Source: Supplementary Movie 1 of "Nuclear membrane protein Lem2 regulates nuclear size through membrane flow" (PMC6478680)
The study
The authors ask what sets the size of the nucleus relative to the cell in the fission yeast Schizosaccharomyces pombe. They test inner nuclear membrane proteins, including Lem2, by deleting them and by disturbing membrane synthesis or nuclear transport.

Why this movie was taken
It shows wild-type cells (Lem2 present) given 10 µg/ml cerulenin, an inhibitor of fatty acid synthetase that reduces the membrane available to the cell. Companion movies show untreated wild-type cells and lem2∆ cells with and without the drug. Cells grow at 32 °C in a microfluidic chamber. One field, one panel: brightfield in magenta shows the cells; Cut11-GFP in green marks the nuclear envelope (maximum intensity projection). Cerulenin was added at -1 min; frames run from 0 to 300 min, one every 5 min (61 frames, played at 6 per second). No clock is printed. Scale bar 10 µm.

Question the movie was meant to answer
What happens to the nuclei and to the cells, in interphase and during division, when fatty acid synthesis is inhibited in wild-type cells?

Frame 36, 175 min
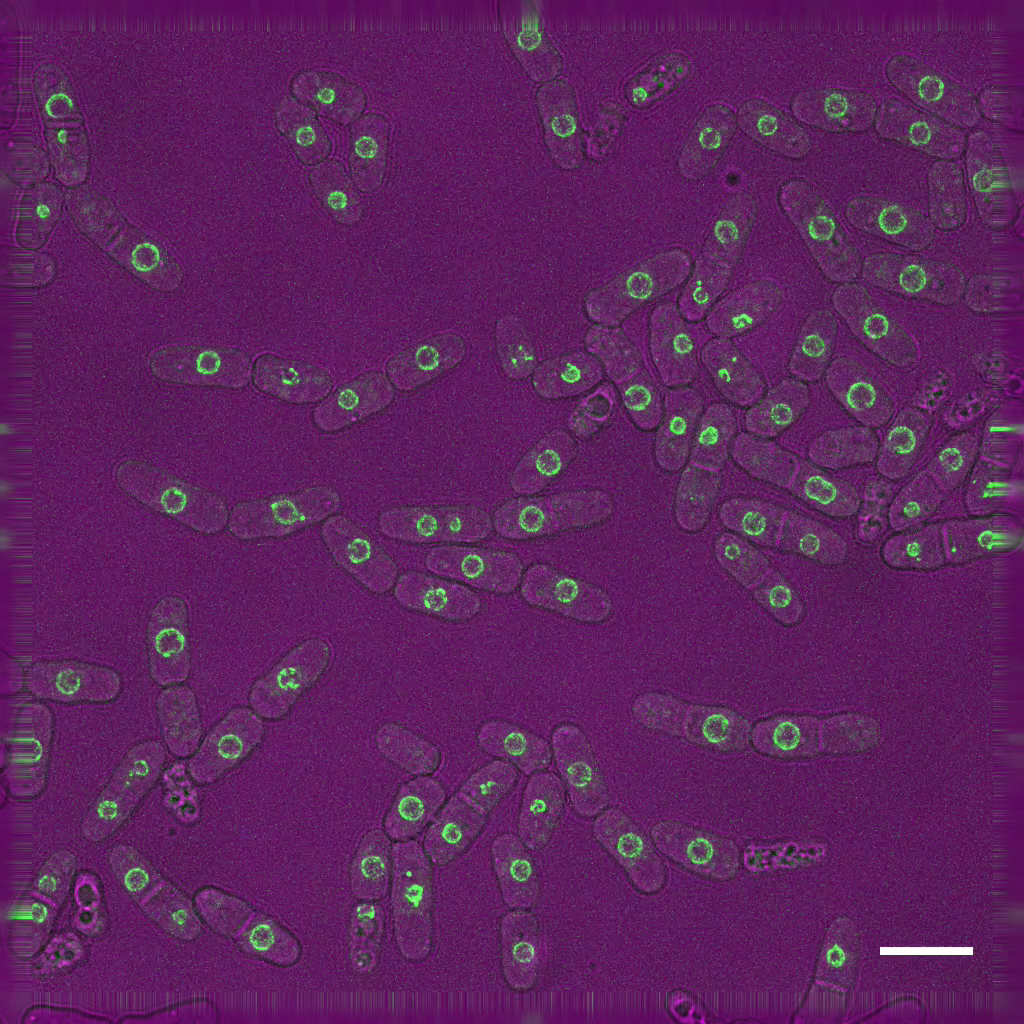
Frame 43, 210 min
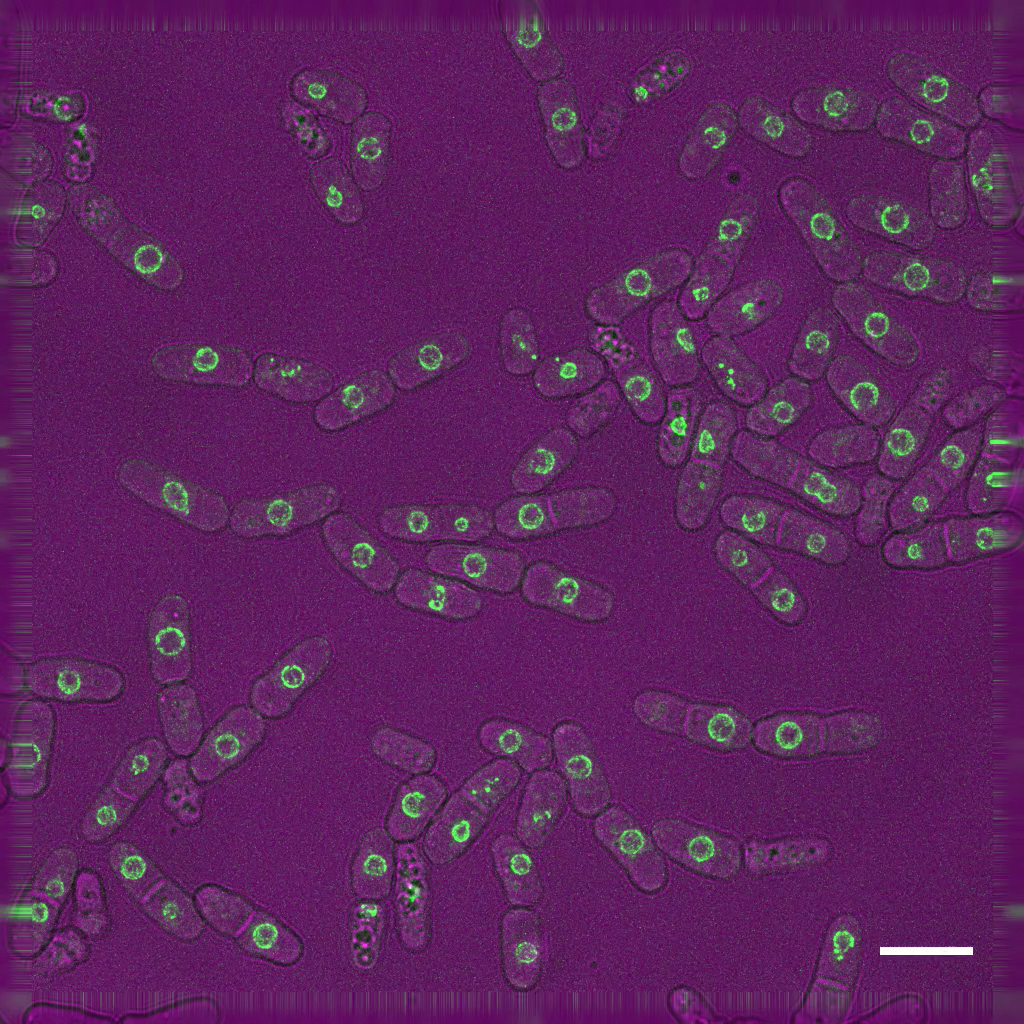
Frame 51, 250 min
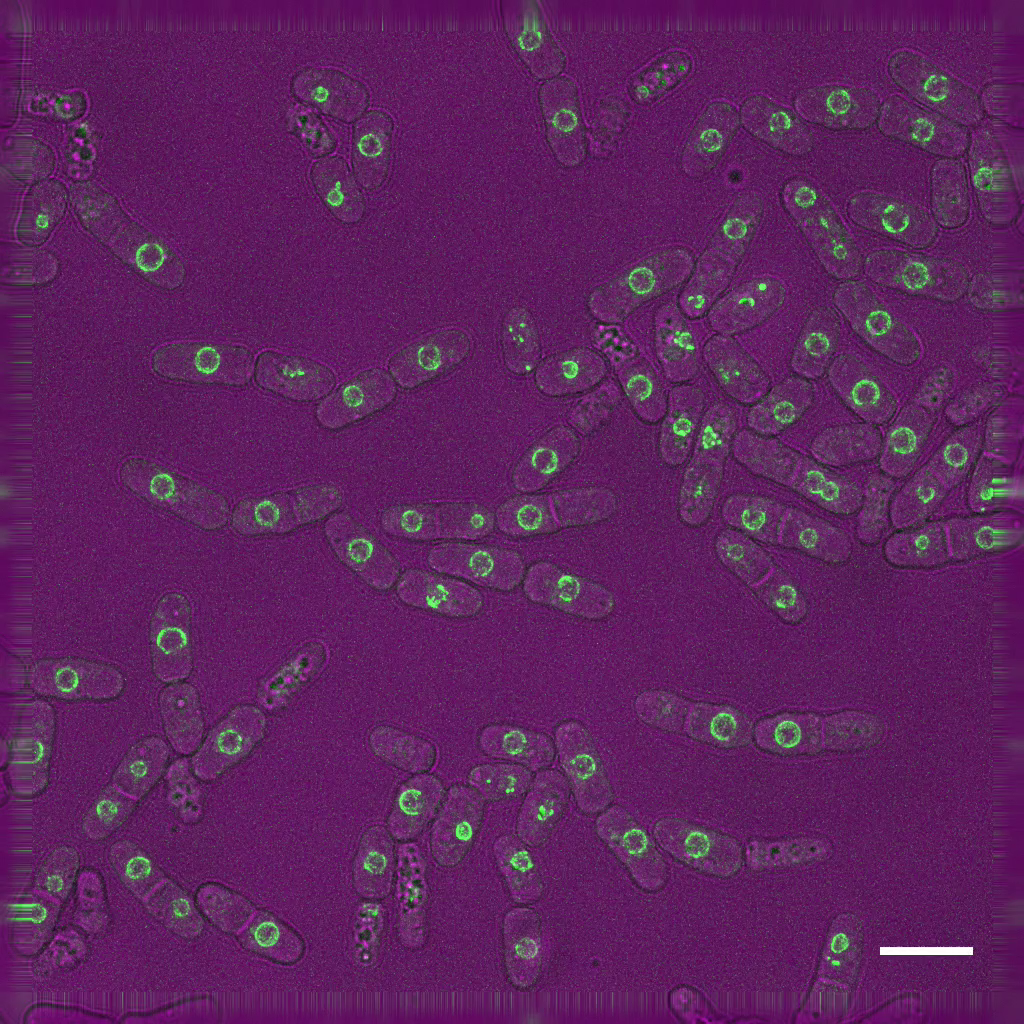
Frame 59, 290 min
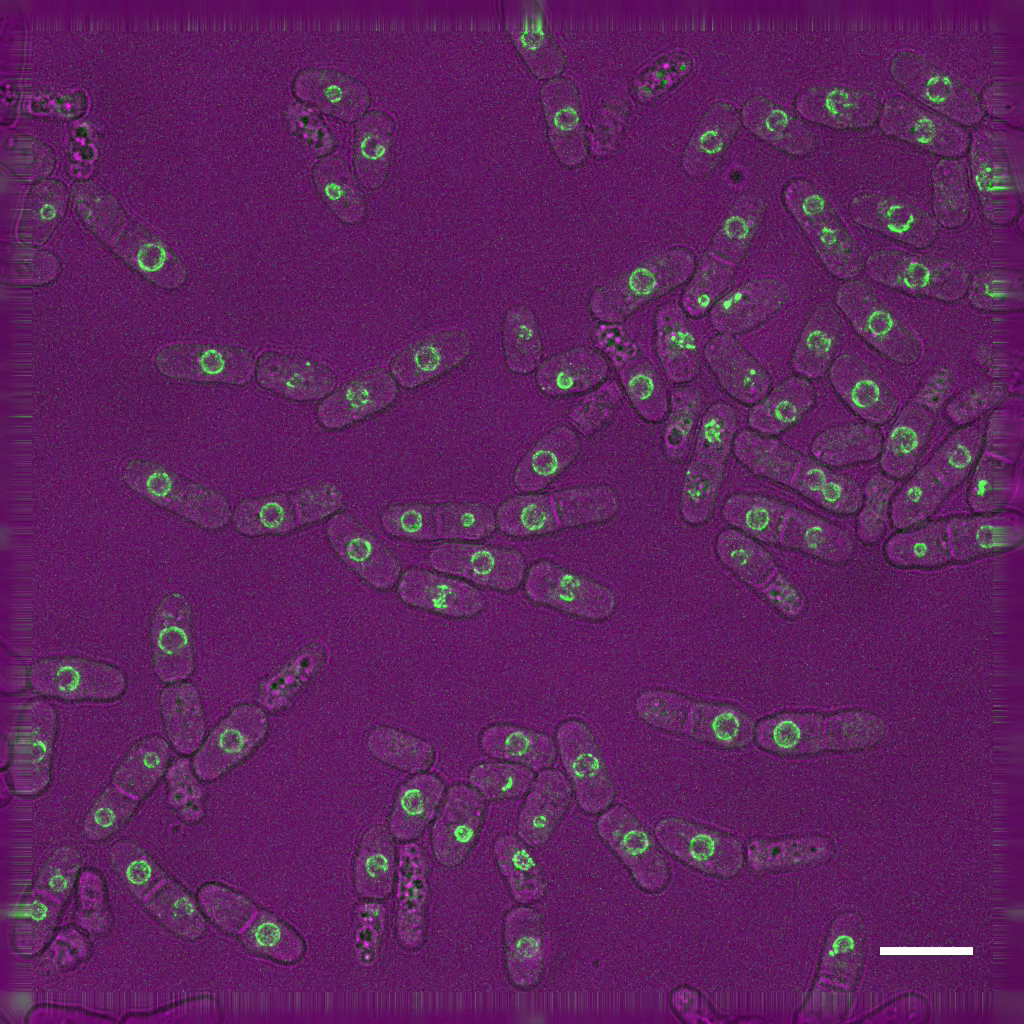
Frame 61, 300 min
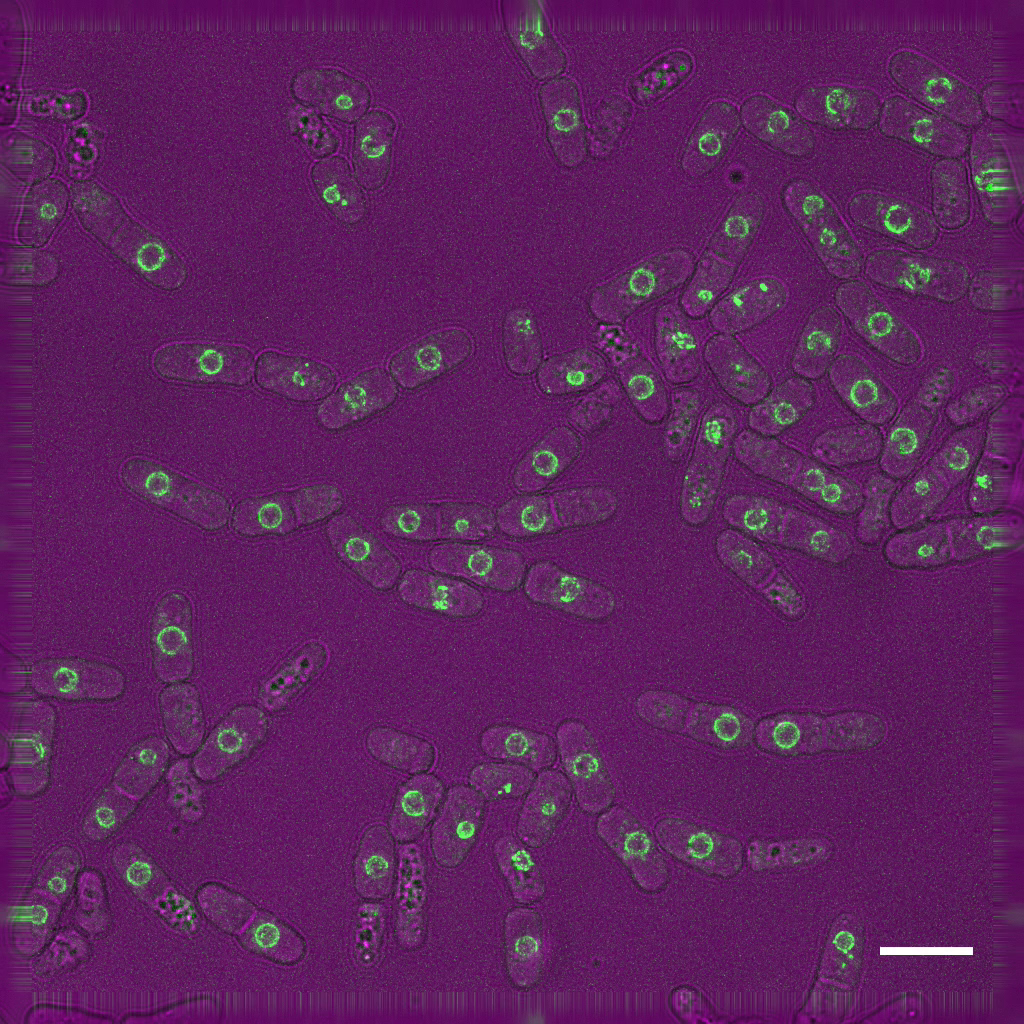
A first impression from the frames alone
A retained nucleus slowly becomes two touching lobes and stays that way for over an hour. Seen: a round nucleus elongates from about 160 min, shows a Cut11 line across its middle by about 175-205 min, and is two touching rounded lobes by about 230 min. The lobes do not part by 300 min, and no long spindle-shaped stage is seen in the sampled frames. Normal envelope extension in this movie takes about 5-10 min. Established: closed anaphase is driven by a spindle. Inference: this may be a stalled second mitosis, or a spindle-independent lobulation or internal septation of an envelope with excess area relative to its contents (for example after volume loss). Either differs from the common tether and collapse outcomes, and only one retained nucleus clearly does it.

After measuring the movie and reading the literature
Stranded yeast nucleus slowly pinches into two lobes
In one yeast cell whose division had failed under a drug that blocks fatty-acid synthesis, the stranded nucleus stayed round for about an hour and a half and then, over about an hour, slowly pinched into two touching balls, without the bright pole spots that preceded other divisions in the same field; the cause is untested.

What cannot be tested here comes first: there is no spindle, spindle-pole, chromatin or nucleolar marker and no z-stack, so the cause is open. The event is one nucleus, one of five clear retained nuclei in this movie.

That nucleus tries to divide at 45-50 min, extends, and springs back to a sphere by 55 min; a septum then cuts off an anucleate half. Such failure is expected from published work on fatty-acid synthase inhibition. It stays round until about 145 min, lengthens gradually, shows a Cut11 line across its middle from about 180-190 min, and is two smooth lobes by 205-230 min. They stay together, apart from a dim gap at 295 min that corrects 'do not part'. The track is unbroken and neighbours stay round, so overlap, focus or drift are poor explanations.

The change took 65 min, against 5-10 min in 29 of 29 filtered elongations. The filter favoured fast divisions, so I measured all episodes: this one is still the longest of 82. Two other late attempts were also slow, which helps the rival of a stalled second mitosis. However, both show a rise in a spot score for Cut11 at spindle poles (1.87, 1.83), as do 29 of 29 controls (1.64 or more); this nucleus showed it before its first attempt (1.83) but not before lobulation (at most 1.46). The score is imperfect: 6 of 21 baselines also reach 1.64, and a second score puts this nucleus only just below the controls (90 against 91). A weak spindle is not excluded, and the lobes lie along the cell axis, which suggests a directed force.

Summed Cut11 is flat during the change. Fits at 235-255 min suggest near-constant area and some volume loss, but the 205 min fit shows unchanged volume and more area, and many fits failed. 'Fixed envelope' is therefore only a possibility.

It was seen in neither testable other movie (untreated wild type, treated lem2-delta); the other treated wild-type movie ends at 150 min.

The paper mentions aberrant mitoses only; Fig. 2 stops at 150 min and Supplementary Fig. 3 shows no such nucleus clearly. The nearest opened work is spindle-free nuclear fission, which is ruffled and mitotic. Best reading: slow lobulation outside normal mitosis, about 50%; stalled second mitosis, about 30%. A long cerulenin movie with tubulin, SPB and histone markers would decide.

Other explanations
1. Stalled or weak second mitosis, about 30%. For: axis along cell; onset about 105 min after the first attempt; two similar bodies, nearly parted at 295 min; late attempts under the drug can be slow (274,512 and 176,495). Against: those slow attempts show SPB-like spots and pointed tips, then round up; this nucleus shows neither. A weak spindle cannot be excluded from a projection at 5 min intervals.
2. Known spindle-free nuclear fission (PMC2953530), about 12%. For: two bodies without a long stage. Against: published form is ruffled, with mitotic Cut11 on SPBs; here the outline is smooth. No microtubule drug was used.
3. Slow decline of the nucleus, about 5%. For: one lobe dims and opens late. Against: dying nuclei here ruffle and clump.
4. Two overlapping nuclei, under 2%: one sphere becomes two smaller lobes in an unbroken track with no brightness jump.
5. Focus, drift or display artefact, about 1%: neighbours stay round in the same frames.

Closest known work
Nearest: PMC2953530 (opened), spindle-free nuclear fission in fission yeast, Cut11-GFP. Same: nucleus pinches into two without a normal long dumbbell. Differs: SIN mutant with a microtubule drug or a spindle mutant, ruffled envelope, mitotic Cut11 on SPBs, needs SPBs and actin. Left as new: a slow, smooth, persistent two-lobed form after a failed first division under a fatty-acid block, in one cell.
PMC4813296 (opened): fatty-acid synthase inhibitor; chromosomes transiently separate, nucleoli rarely, spindle collapses and chromatids re-associate. Accounts for the failed first attempt; passages read do not describe later slow lobulation.
PMC1993828 (opened): vesicle mechanics; sphere/daughter diameter ratio 1.27 and 26% area gain in normal mitosis.
PMC12871194 (opened): cerulenin and spindle compression; passages read concern spindles, not slow lobed nuclei.
Abstracts only: PMC8967992 (fewer pores over nucleolus), PMC12714134 (enlarged nuclei, delayed abnormal division).

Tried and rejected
Constant-area claim dropped to a lean: the 205 min fit supports constant volume, and many fits failed. 'Only 5-10 min elongations in this movie' dropped: the filter selected fast ones, and late slow attempts exist. 'No SPB spot' softened: baselines overlap. Bleaching reference: only one track passed, not used. Automatic list of 10 reverted nuclei reduced by eye to 5 clear cases. Edge tracks are padding artefacts. Dim lobe as nucleolus not accepted: round nuclei also gain gaps late. Checks gave no output or an error and were rewritten.

